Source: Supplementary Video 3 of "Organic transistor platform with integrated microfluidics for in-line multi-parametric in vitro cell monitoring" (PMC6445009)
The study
The authors build organic electrochemical transistors (OECTs), whose conducting-polymer channel is transparent, into a microfluidic device. They use them to follow layers of MDCK II cells (dog kidney epithelium) electrically and under the microscope.

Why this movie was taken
It is the microfluidic version of their electrical wound assay. Voltage pulses (typically below 3 V, 40 kHz) are applied through the transistor channel to electroporate the cells lying on it; the layer is then filmed. Cells express LifeAct-TagRFP, which labels F-actin; this fluorescence appears to be the large view, displayed in cyan. The small greyscale inset, top right, appears to be the matching brightfield view. The large black blocks are the gold source and drain contacts, which block the view; the transistor channel lies between them. The movie opens with a title card. A clock in minutes is printed and reads 240 min at the end; the frame interval is not stated. Scale bar 50 µm.

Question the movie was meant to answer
What do the cells on and around the transistor channel do over the hours after the electrical pulses?

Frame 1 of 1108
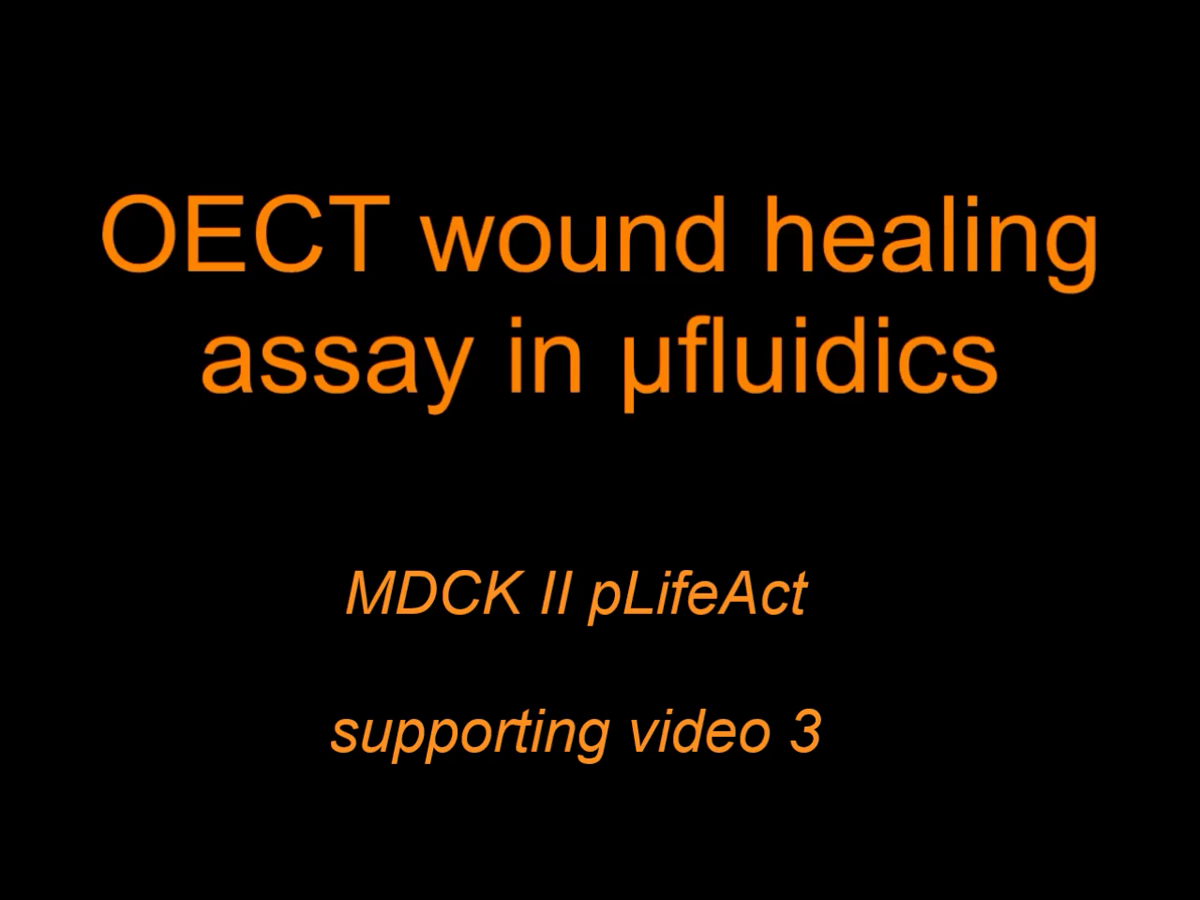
MDCK II cells, a dog kidney tubule line, form a single-layered epithelium that separates an apical from a basal compartment. Tight junctions seal neighbouring cells, E-cadherin adherens junctions couple them mechanically, and F-actin with myosin II underlies both as a cortical belt and as basal stress fibres. LifeAct-TagRFP binds F-actin, so it should report junctional outlines, stress fibres and protrusions; it does not measure membrane integrity directly.

The experiment perturbs only the cells lying on the transistor channel. Pulses there raise the voltage across their membranes until pores open. In other cells, brief poration can reseal, whereas severe poration lets in calcium, drains ATP and ion gradients, and kills the cell. Dead cells then lose their cortical actin and may detach or be extruded. In other MDCK wounds, surviving neighbours close the gap by crawling on lamellipodia, by contracting an actomyosin cable along the margin, or both. The cells beyond the channel therefore serve as an internal comparison and as the likely source of repair.

This opening frame is a title card naming a wound healing assay with MDCK II pLifeAct cells. It shows no tissue, so confluence, actin organisation and any injury cannot yet be judged.

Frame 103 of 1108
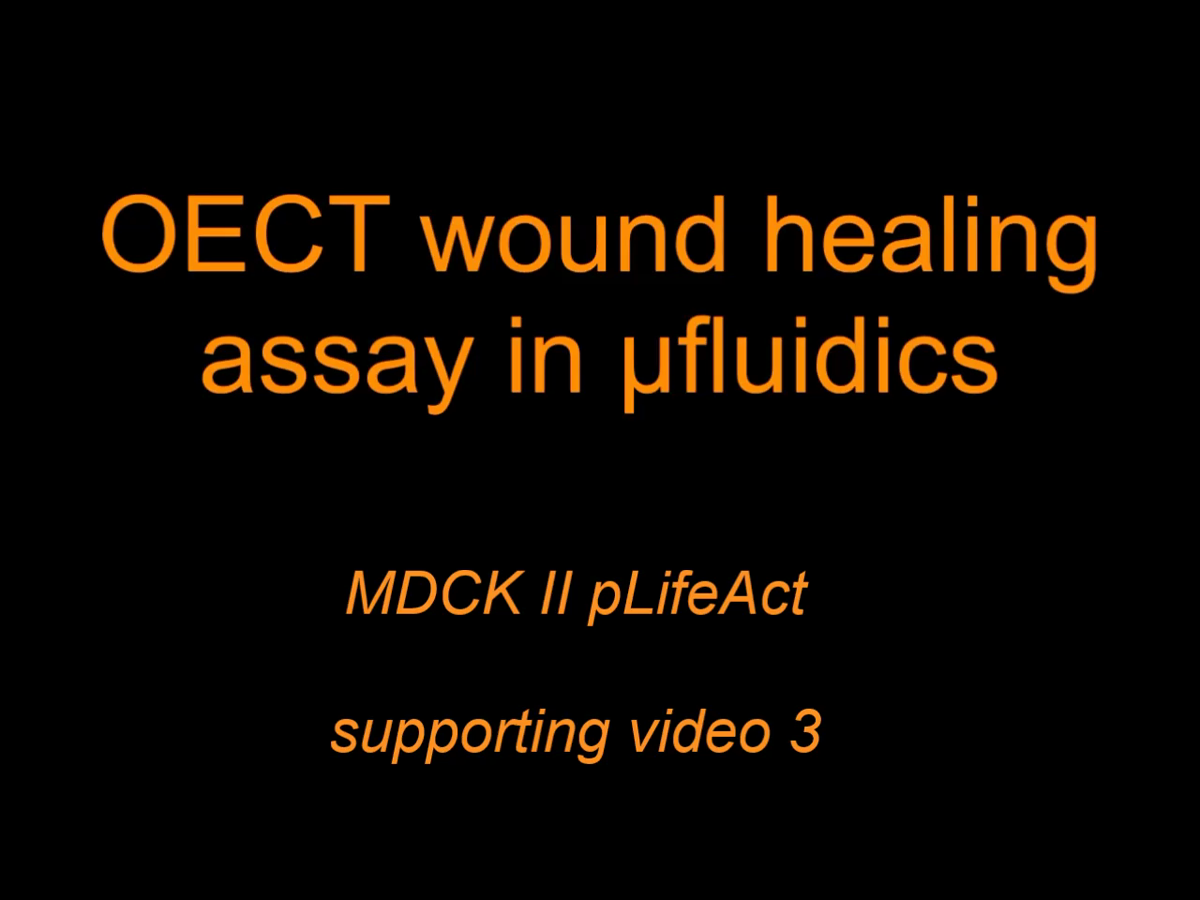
The MDCK II layer is still not in view: the title card runs through this whole interval, so nothing can be said yet about its junctions, its actin or any injury. No biological time can be assigned to these frames either, because the experiment's printed clock has not appeared, and the wait says nothing about how fast the cells respond to the pulses.

When the tissue appears, the first thing to establish is whether the cells on the channel still hold a continuous LifeAct-TagRFP-labelled cortex. If they do, the opening view probably precedes the damage or follows poration that the cells survived. If they are already rounded or have lost their F-actin outlines while cells beyond the channel keep theirs, the pulses have probably already killed them.

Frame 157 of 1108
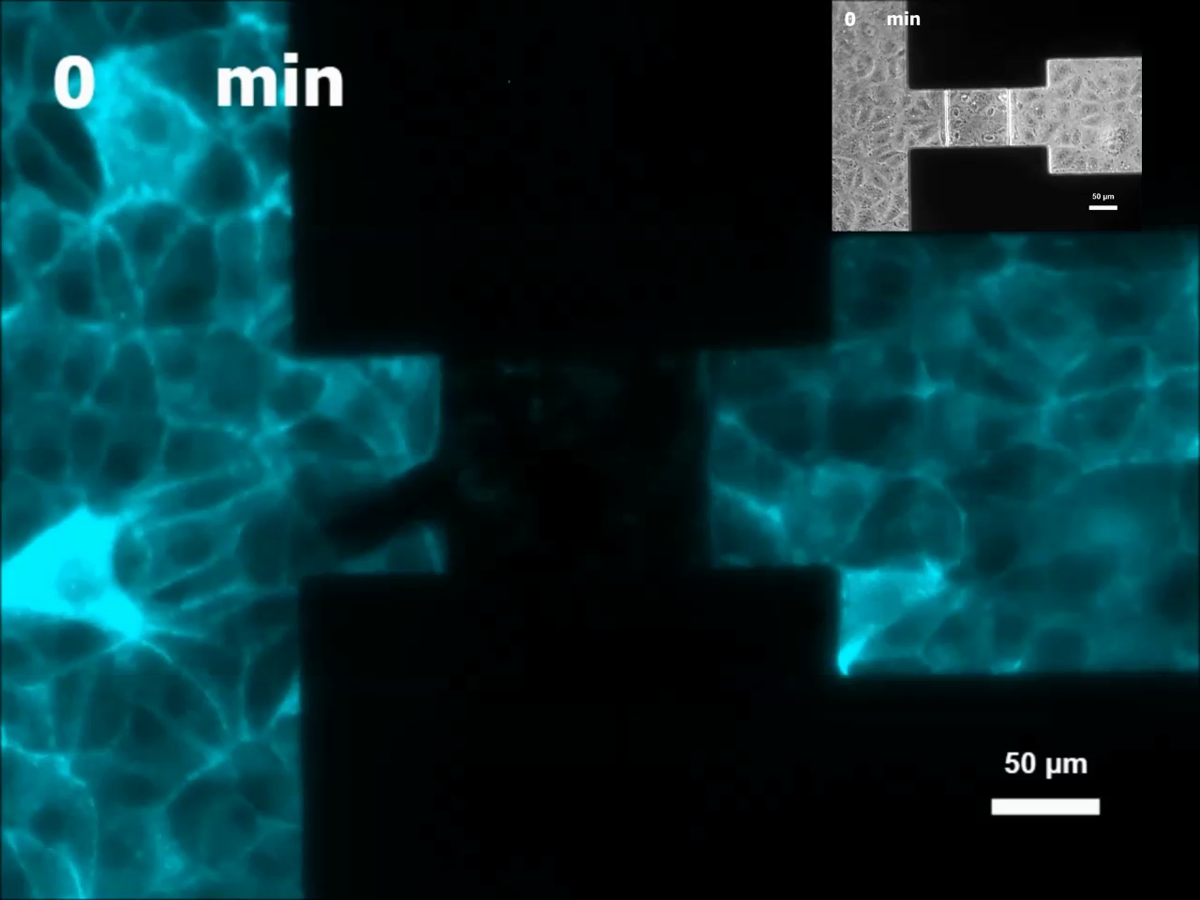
The cells on the channel have probably already been killed by the pulses at 0 min, while their neighbours remain an intact epithelium. Across the roughly 120 µm channel, LifeAct-TagRFP outlines are almost absent, yet the brightfield view still shows compact, sharply contrasted bodies there, as expected of condensed nuclei in dead cells that have not detached. Porated membranes would let soluble LifeAct-TagRFP leak out while cortical F-actin breaks down. The polymer may dim fluorescence too, so signal from any cells that later enter will test this reading.

The injury stops abruptly at the channel borders, where surviving cells keep continuous junctional actin, some of it running along the margin. That could be an early cable or simply ordinary cortex. One dark, elongated gap reaches past the border, perhaps a dead cell that straddled it or a non-expressing cell. The very bright cell farther away probably just expresses more reporter. No pre-pulse view is shown, and repair is not yet visible.

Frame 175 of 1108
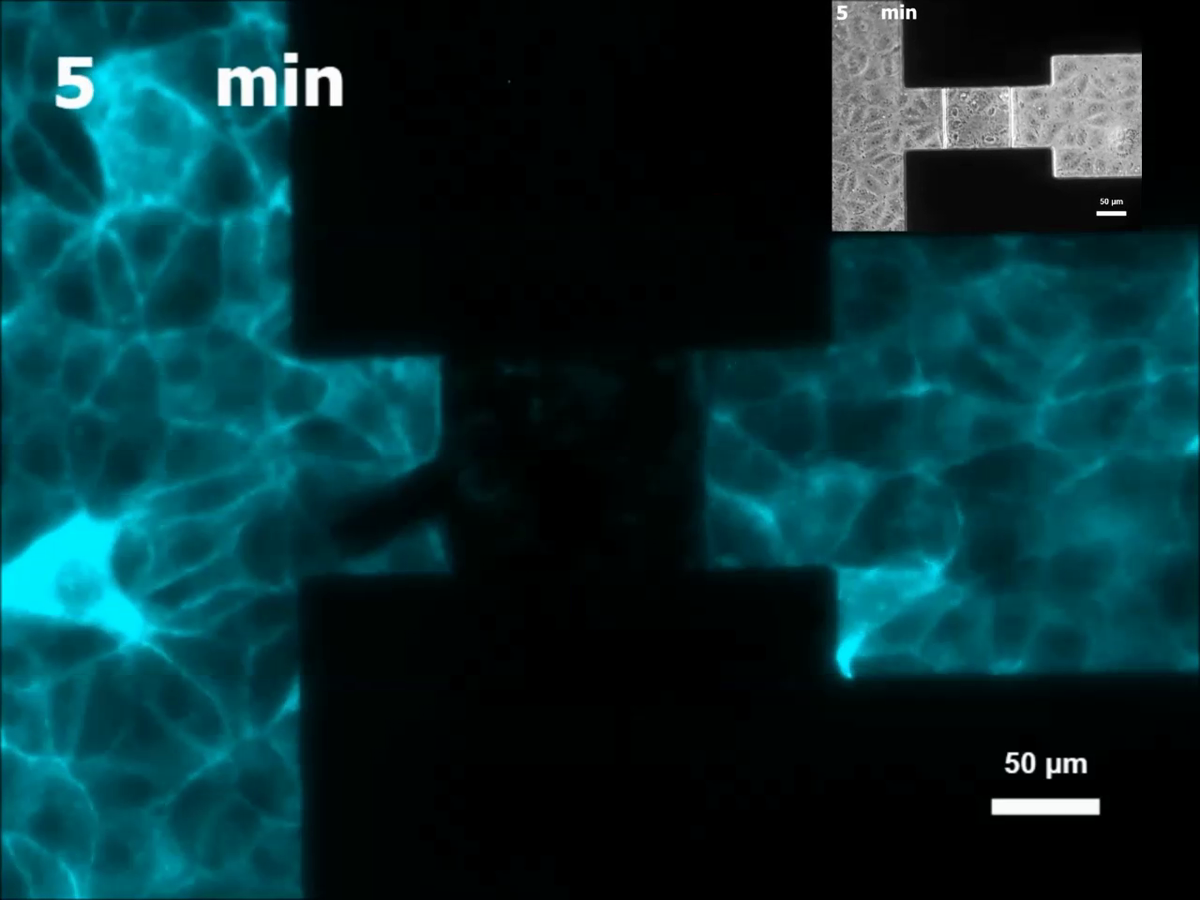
In the first 5 min the dead patch stays dead and the neighbouring epithelium holds together, with repair at most just beginning. The cells on the channel regain no LifeAct-TagRFP outlines, and their compact bodies remain in brightfield. In other cells, mild poration reseals within seconds to minutes, so this favours lethal injury, although actin can recover more slowly than the membrane.

Beyond the channel, junctions shift only slightly and no cell rounds up or detaches, so death is not visibly spreading. The margin shows no thickened F-actin cable, and the elongated gap past the border stays open. The cell in the corner between that gap and the lower contact, and much of the margin opposite, reach about 2 µm farther onto the channel, while the gap-side margin near the upper contact hardly moves. That would suit first thin lamellipodia, and the walls of the gap stay put, so a general blur is an unlikely cause, but one small step is only a hint. The dead cells still occupy the channel, so the neighbours probably have to move over, under or between them.

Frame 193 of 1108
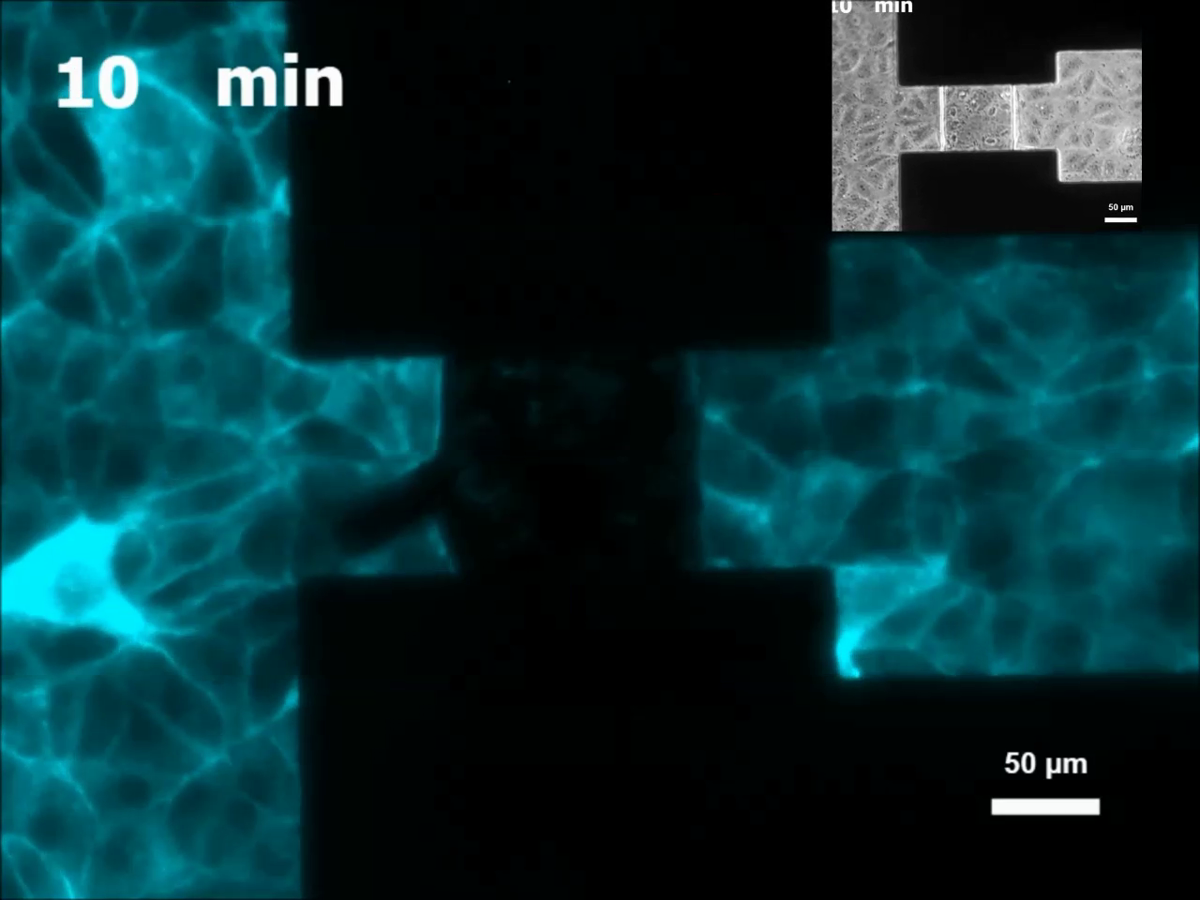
The surviving cells are starting to push onto the dead patch from both sides. LifeAct-TagRFP signal opposite the elongated gap reaches another 2 to 3 µm over the channel, the corner cell beside the gap extends its tip by a further 3 to 4 µm, and the gap-side margin near the upper contact now moves too, by about 2 to 3 µm. The walls of the gap itself stay in place, so the steps are not just blur. They suit thin, Arp2/3-driven lamellipodia, though these frames cannot resolve the actin network, and passive spreading after loss of the dead neighbours' tension could look similar.

The dead cells regain no F-actin outlines and their bodies still occupy the channel. The gap stays open, and no thickened, continuous cable forms along the margin, so crawling currently has more support than purse-string closure. Farther back, the neighbours' junctions shift and some appear sharper, which may be ordinary remodelling or a change of focal plane. Their sheet stays continuous, again arguing against spreading death.

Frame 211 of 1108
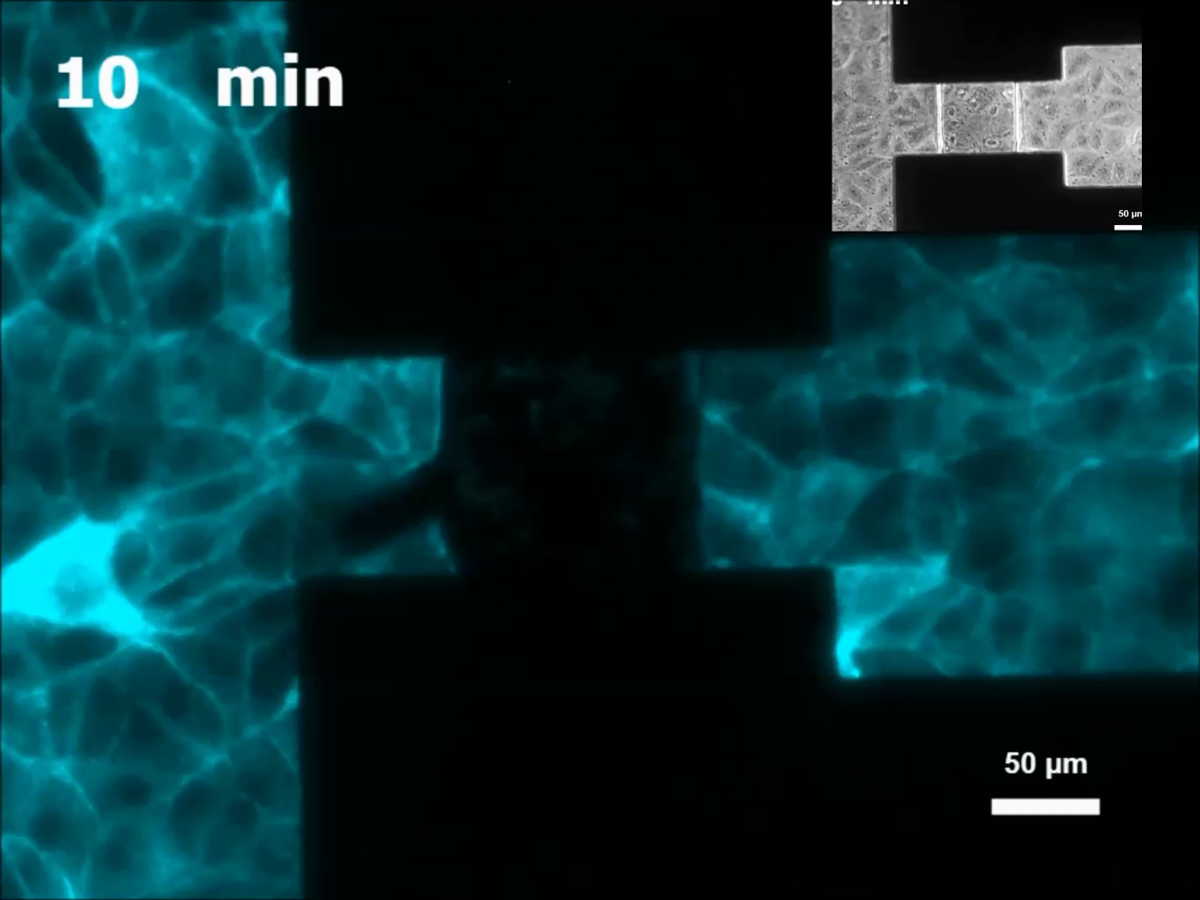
The epithelium shows no new behaviour here. The clock stays at 10 min and the LifeAct-TagRFP image is held, so no biological time passes, and the unchanged margin cannot be read as a pause in the neighbours' advance. The brightfield view is being enlarged together with its scale bar, so the dead patch is not expanding, nor are the cells around it spreading.

That view still shows compact, high-contrast bodies on the channel next to an unbroken sheet of flattened neighbours. This fits the reading that the dead cells remain attached and the injury is confined to the channel. The evidence for crawling therefore still rests on the two small steps up to 10 min. The next clock step will have to show whether the faint LifeAct-TagRFP signal moves farther over the channel.

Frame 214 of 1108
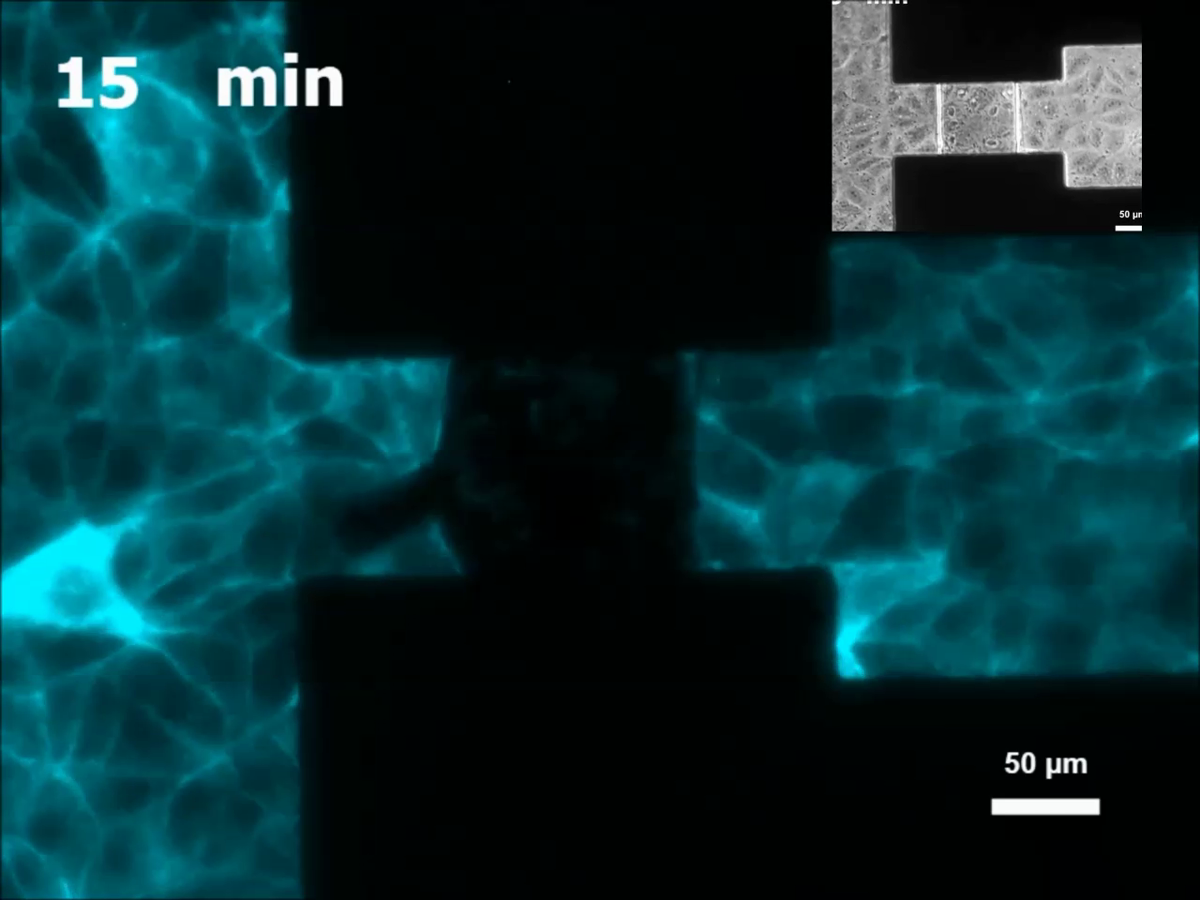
The epithelium keeps advancing from both sides, with the corner cell beside the gap moving farthest. Between 10 and 15 min its tip extends about 3 µm along the contact. Across the gap, the margin near the upper contact gains about 2 µm while the stretch nearer the gap hardly moves, so a nearly straight front is becoming slanted. The opposite margin gains only about 1 to 2 µm.

Such uneven, cell-by-cell advance suits local protrusion, probably Arp2/3-driven lamellipodia, better than a cable, which would tend to straighten the edge. A thin LifeAct-TagRFP line still runs along part of the margin, so some actomyosin tension there remains possible. Junctions behind the front stay continuous, so these cells probably push out while still attached to their neighbours. The gap remains open, and the dead patch regains no F-actin outlines.

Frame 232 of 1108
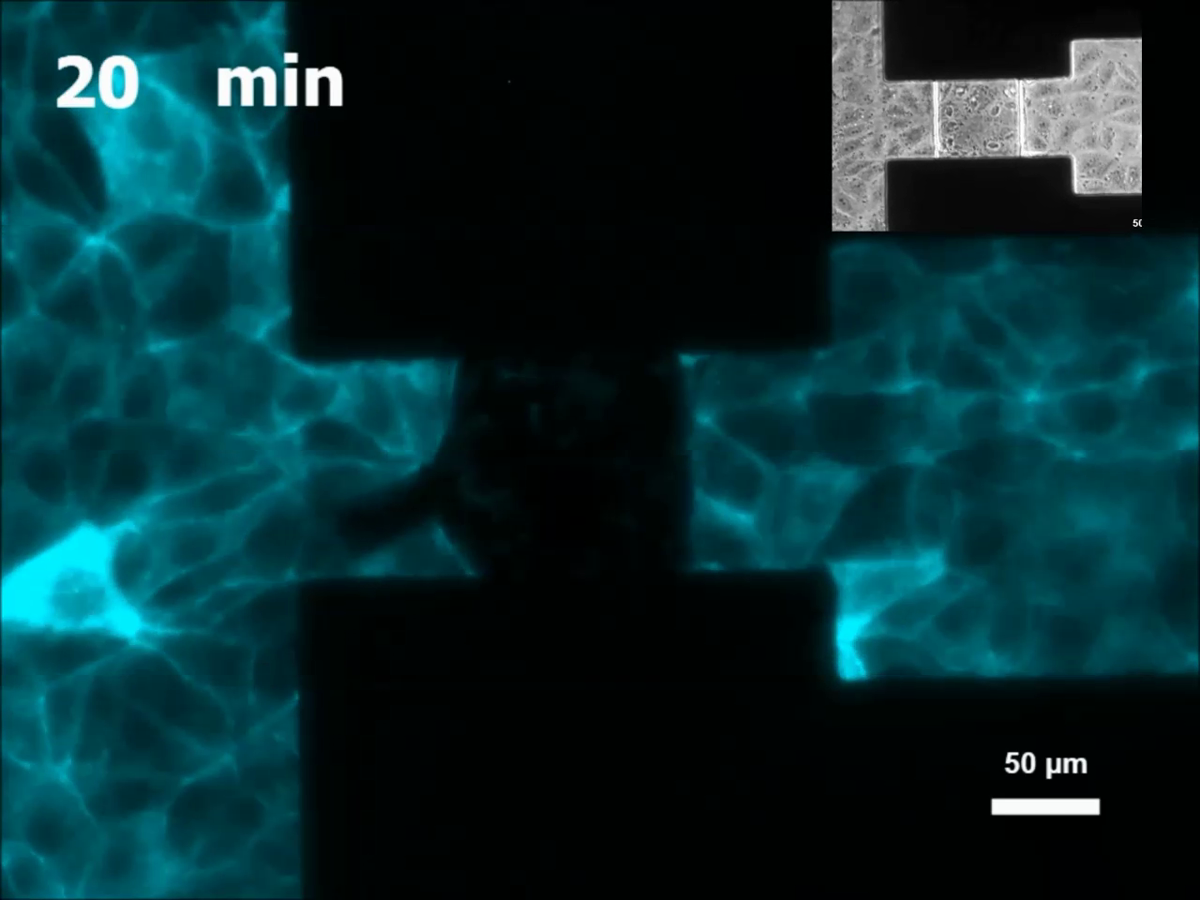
The corner cell next to the gap now extends faster. Between 15 and 20 min it stretches its pointed tip about 6 to 7 µm along the contact edge, roughly twice its previous step. The other fronts keep a slower pace: the margin across the gap gains about 2 to 3 µm, and the opposite margin about 3 µm at the lower contact and 1 to 2 µm over much of the rest.

The junctions just behind these fronts barely move, so the leading cells are lengthening rather than being pushed forward by the sheet. At about 1.4 µm/min, the corner tip outpaces reported MDCK sheet edges, which moved at about 11 µm per hour at their fastest in one study (PMC4831833), but suits lamellipodial extension, strengthening the crawling interpretation. A contracting cable would not readily draw out such a tip. The contact edge may offer better grip or fewer obstructing dead cells, and cells hidden over the gold could also contribute.

The gap remains open, and the dead patch still regains no F-actin outlines.

